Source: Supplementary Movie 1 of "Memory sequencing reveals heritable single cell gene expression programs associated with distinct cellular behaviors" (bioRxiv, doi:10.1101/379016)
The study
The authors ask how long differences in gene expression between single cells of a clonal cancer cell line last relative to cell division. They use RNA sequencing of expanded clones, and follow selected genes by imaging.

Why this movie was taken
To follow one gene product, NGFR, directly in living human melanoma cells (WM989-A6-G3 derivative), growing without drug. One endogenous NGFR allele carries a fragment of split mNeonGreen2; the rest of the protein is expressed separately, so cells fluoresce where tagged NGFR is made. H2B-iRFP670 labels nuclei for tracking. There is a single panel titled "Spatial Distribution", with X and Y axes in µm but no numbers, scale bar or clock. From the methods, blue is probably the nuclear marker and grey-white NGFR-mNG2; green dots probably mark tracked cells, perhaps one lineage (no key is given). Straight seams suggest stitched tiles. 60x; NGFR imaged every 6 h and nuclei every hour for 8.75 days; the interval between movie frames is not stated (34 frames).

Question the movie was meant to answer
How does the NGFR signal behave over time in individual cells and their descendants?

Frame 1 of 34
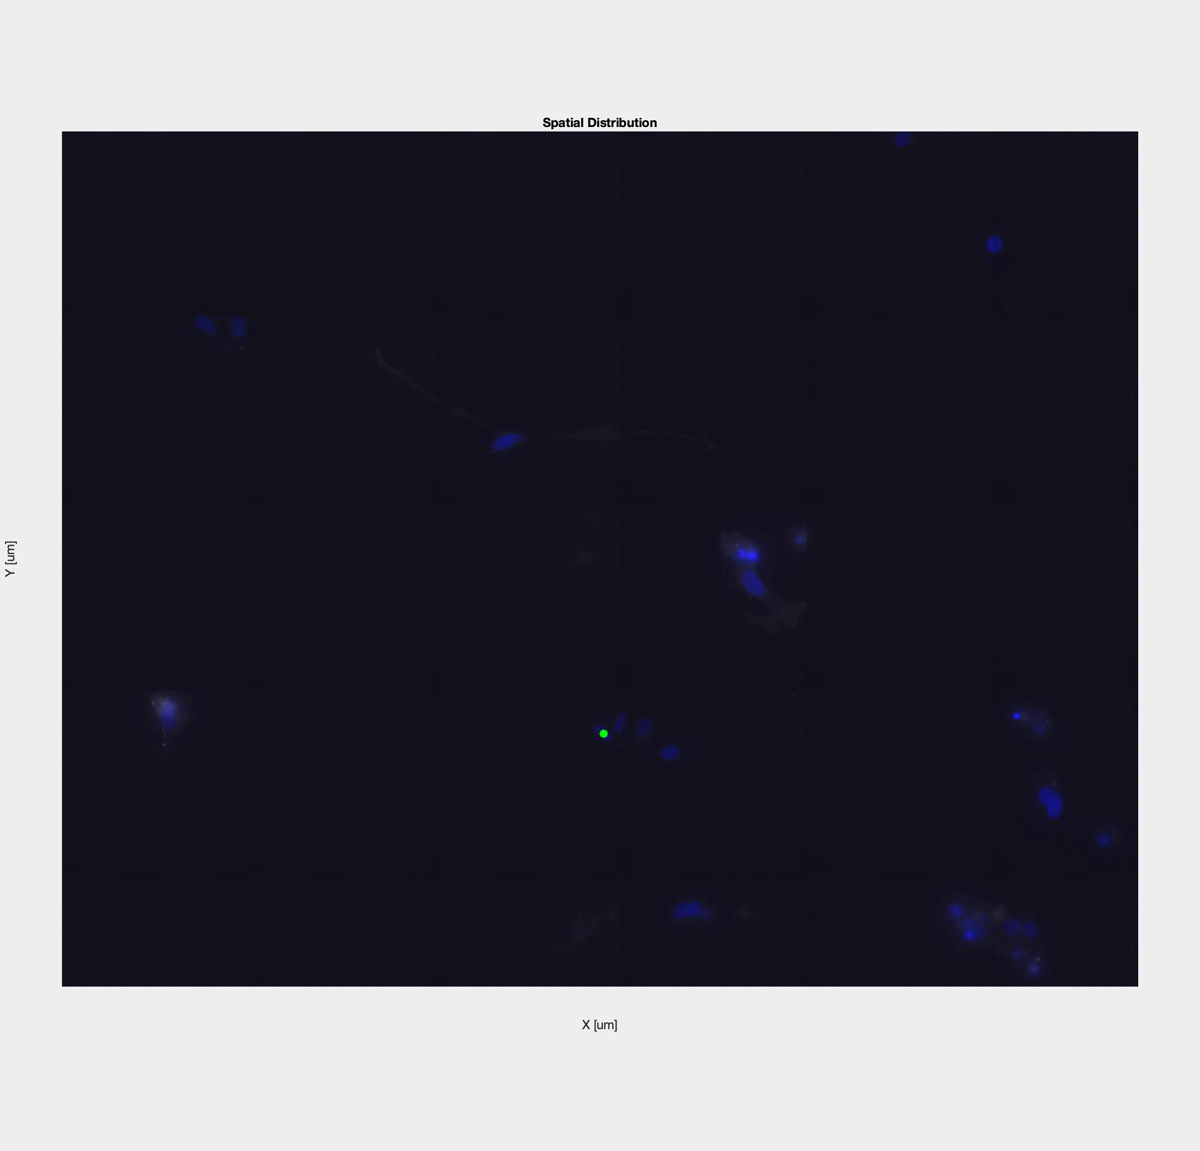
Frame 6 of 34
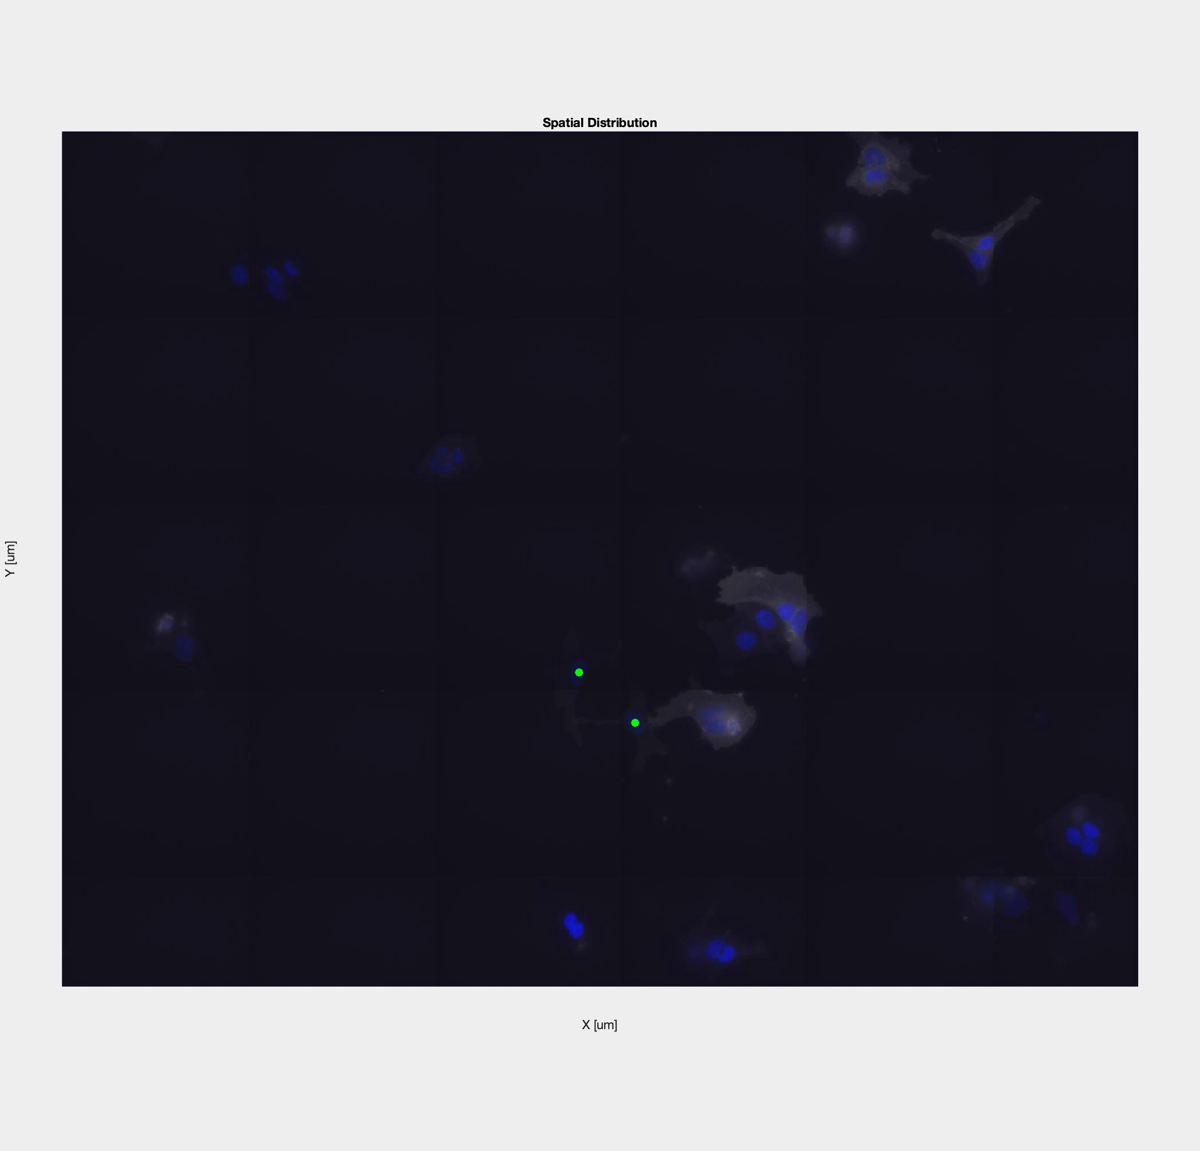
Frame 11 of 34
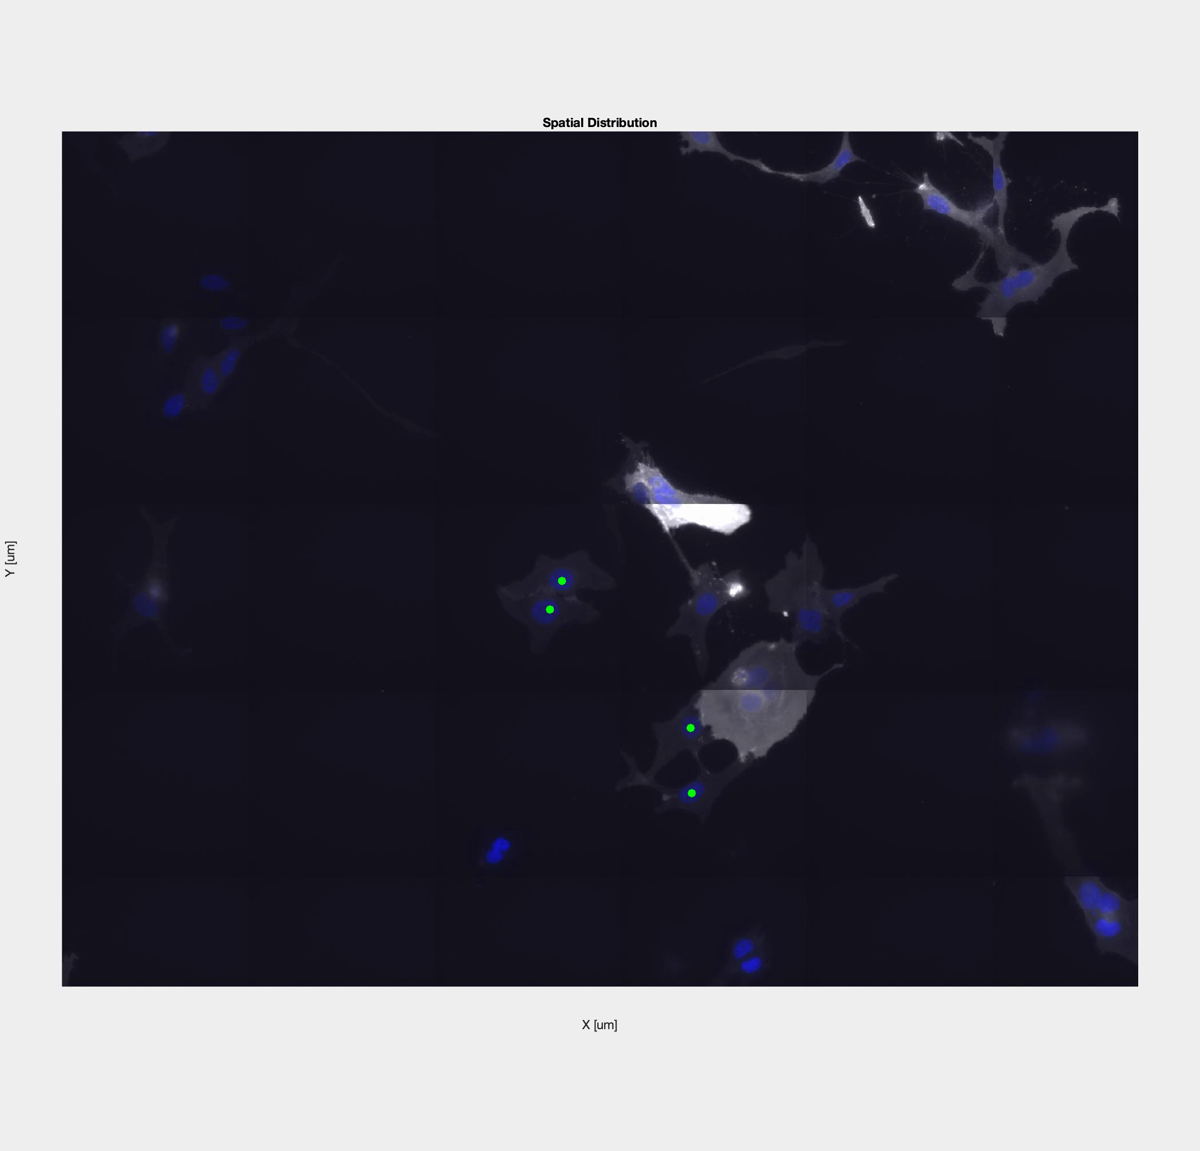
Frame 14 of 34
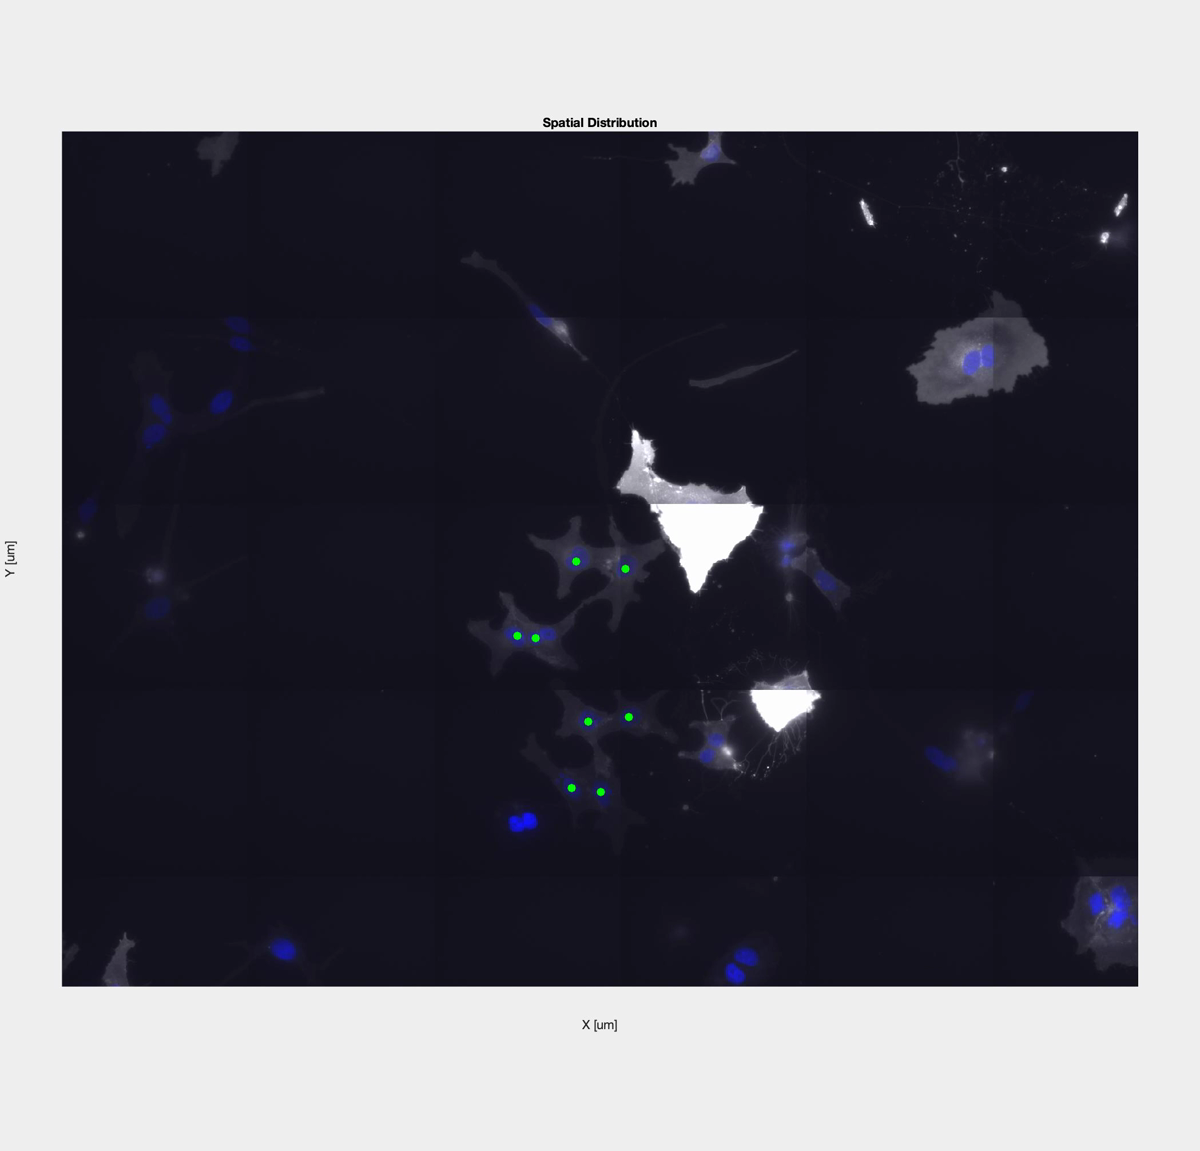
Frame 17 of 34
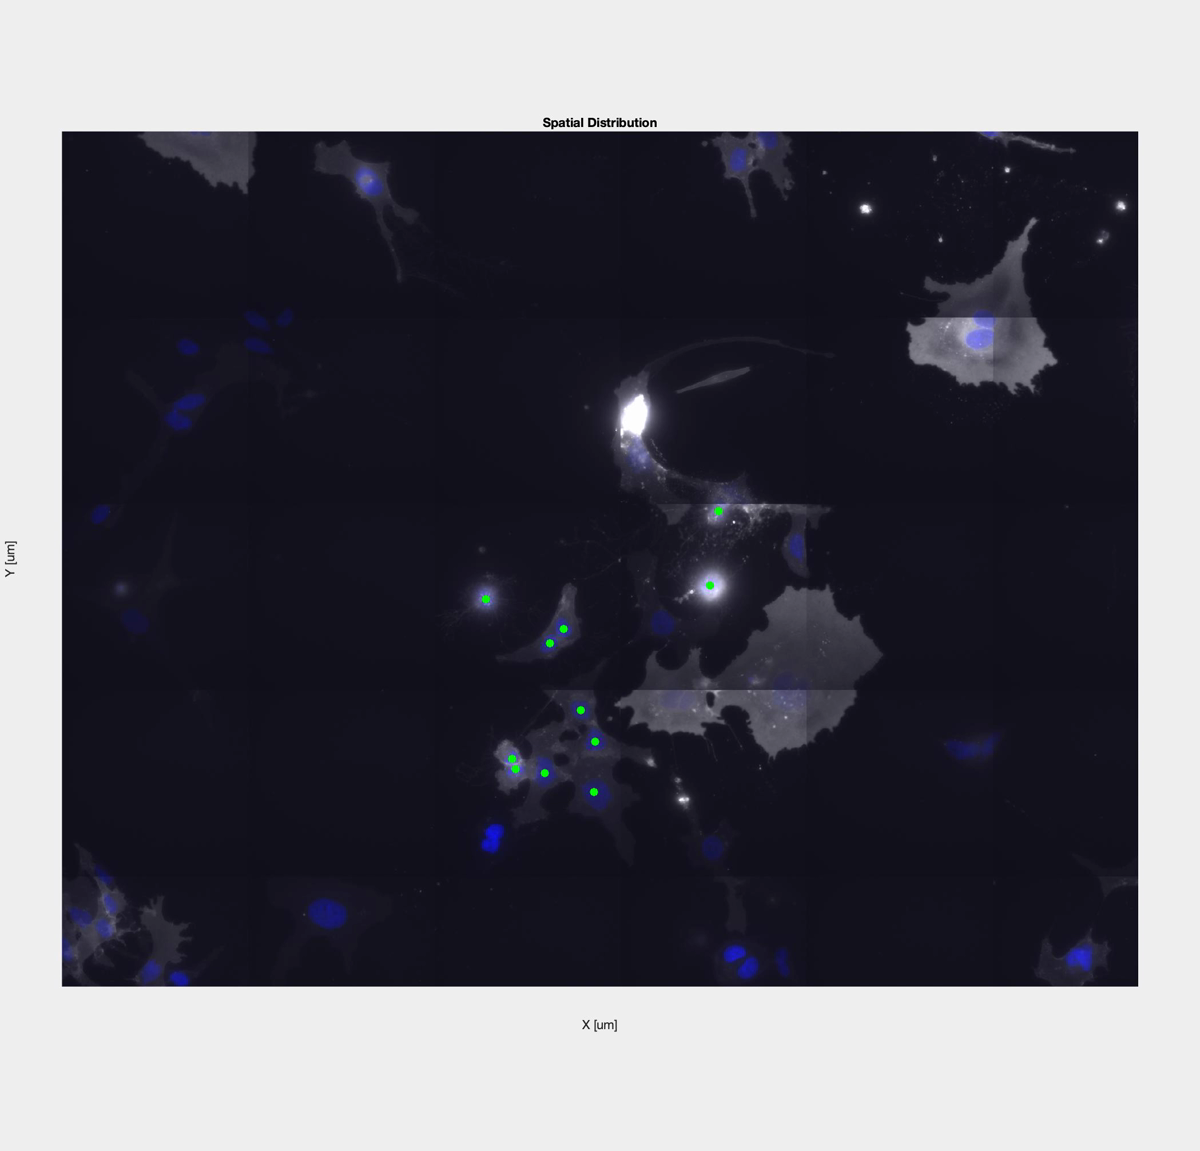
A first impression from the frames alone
Two kinetic modes of NGFR gain: fast switching to high and slow creep to modest. Seen: the upper-right nucleus and its apparent daughters go from no visible signal to a bright family within about five frames, and the central bipolar cell becomes brilliant over a similar span. The tracked lineage needs about fifteen frames to reach only a modest level. Inference: one smoothly drifting variable would not easily give such different rates. A low basal state plus a rarer high-activity state is possible, as is one graded process with widely varying rates.

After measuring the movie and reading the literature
NGFR rises at varied speeds, not clearly two
In one melanoma movie, one family of cells clearly gained the receptor NGFR much faster than the tracked family did, but the four cell groups measured gave four different speeds, so the movie does not show that there are two distinct kinds of gain.

Rare cells of this melanoma clone begin to make NGFR. The first reader saw two families become bright within about five frames while the dotted lineage took about fifteen, and inferred two kinetic modes. The test that would decide this, whole-cell rise rates over many lineages with transcription imaging, cannot be run from this movie.

One of the two fast examples holds. The upper-right nucleus is visible, in focus and dark for three frames and divides. Its daughters go from about 7 to 66 display units in 18 h, and their integrated signal rises about 17-fold. A floating body beside them and the background stay constant. The central bipolar cell is not clean: at frame 6 its place holds a blurred body and a neighbour already fluoresces; its later brilliance is inflated by a thick body and by tile shading of 2.1-2.6x.

The tracked left branch is slower, doubling in about 17 h against about 4 h. Two more groups give about 6 and 10 h, so four groups yield four values over unequal windows. The lineage later reaches nuclear-zone levels near those of the upper-right family, though debris may contribute.

Evidence from within the tracked lineage is mixed. Two of three multimodality tests on its 18-h rises find one mode, one is marginal (p=0.045), and a synthetic two-class mixture is detected; Gaussian mixtures prefer two components. Eleven of 336 rises match the upper-right gain in absolute units, but all come at frame 17 or later, none of those listed matches it in fold, and debris shed by the dying brightest cell may explain some. In Movie 2, both tracked lineages stay low for about a day, then rise steeply, so there slow and fast are successive phases.

The paper already plots such diversity. Fig. 2A shows this lineage creeping for days with sharp rises; the day-4 jump coincides with the debris, but the rise after day 7.25 survives whole-cell segmentation in Supp. Fig. 4. Supp. Figs 3 and 5 show creep followed by a steep rise. Supplementary Note 1 was not opened.

Seen: speeds differ between groups in one movie, and in two Movie 2 lineages change over time. Inferred: one heterogeneous process is the simplest account (about 60%). Untested: mechanism. A two-state promoter remains possible. The contrast is real, the two-mode claim is unsupported, and the main phenomenon is already in the paper's figures.

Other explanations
1. Two promoter states, basal and rare high activity (about 20%). For: the upper-right increments accelerate (+9k, +27k, +63k, +98k per frame, 1 family); BIC prefers two components; fast tracked rises before frame 17 are absent. Against: groups of intermediate speed and no robust second mode. Two states could also produce a continuum of protein rates, so this is not excluded.

2. Measurement effects as the main cause of the contrast (about 10%). For: shading of 2.1-2.6x, saturation (42% of the central component at f13), thick cells and debris. Against: the upper-right pair is unsaturated, in focus and rises far more than 2.6x.

3. Cells entered the field or focus already bright: excluded for the upper-right pair; not excluded for the bipolar cell.

4. A shared stimulus after plating or at the start of imaging, with varied response (about 10%): the four groups all rise between about f4 and f8, which fits; untested.

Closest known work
Nearest, opened: the source preprint 10.1101/379016, same cells and reporter, varied rise rates already plotted; it does not fit rate classes. What is left as new is only the measurement of untracked groups, with no new principle. PMC8835814 (passages opened): NGFR promoter reporter in A375 melanoma, active in a minor subset, live imaging under dabrafenib; the passages read report the share of RFP-positive cells, not single-cell rise kinetics. Abstracts or openings only, not opened: PMC5248573 (drug-induced, reversible NGFR-up state, live imaging); PMC3935871 (varied single-cell timing of on-switching in E. coli arabinose genes); PMC5864076 (fluctuating-rate model of slow gene-state switching). No paper measuring NGFR rise-rate classes was found; search limited to openly licensed papers.

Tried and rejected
Display or exposure change: rejected. Field entry or focus for the upper-right pair: rejected. Bipolar cell as a clean fast switch: rejected, ancestry uncertain. My own earlier wording that the tracked lineage holds rises just as fast: narrowed, since 11 of 336 match in absolute units, none in fold among those listed, and all come at frame 17 or later with possible debris. Two-class test: mixed (BIC for two components, two of three Silverman scales against, one marginal). Movie 2 saturates near +55, so peak rates were not used. Literature: eight searches beyond the opened paper gave no rate-class study.

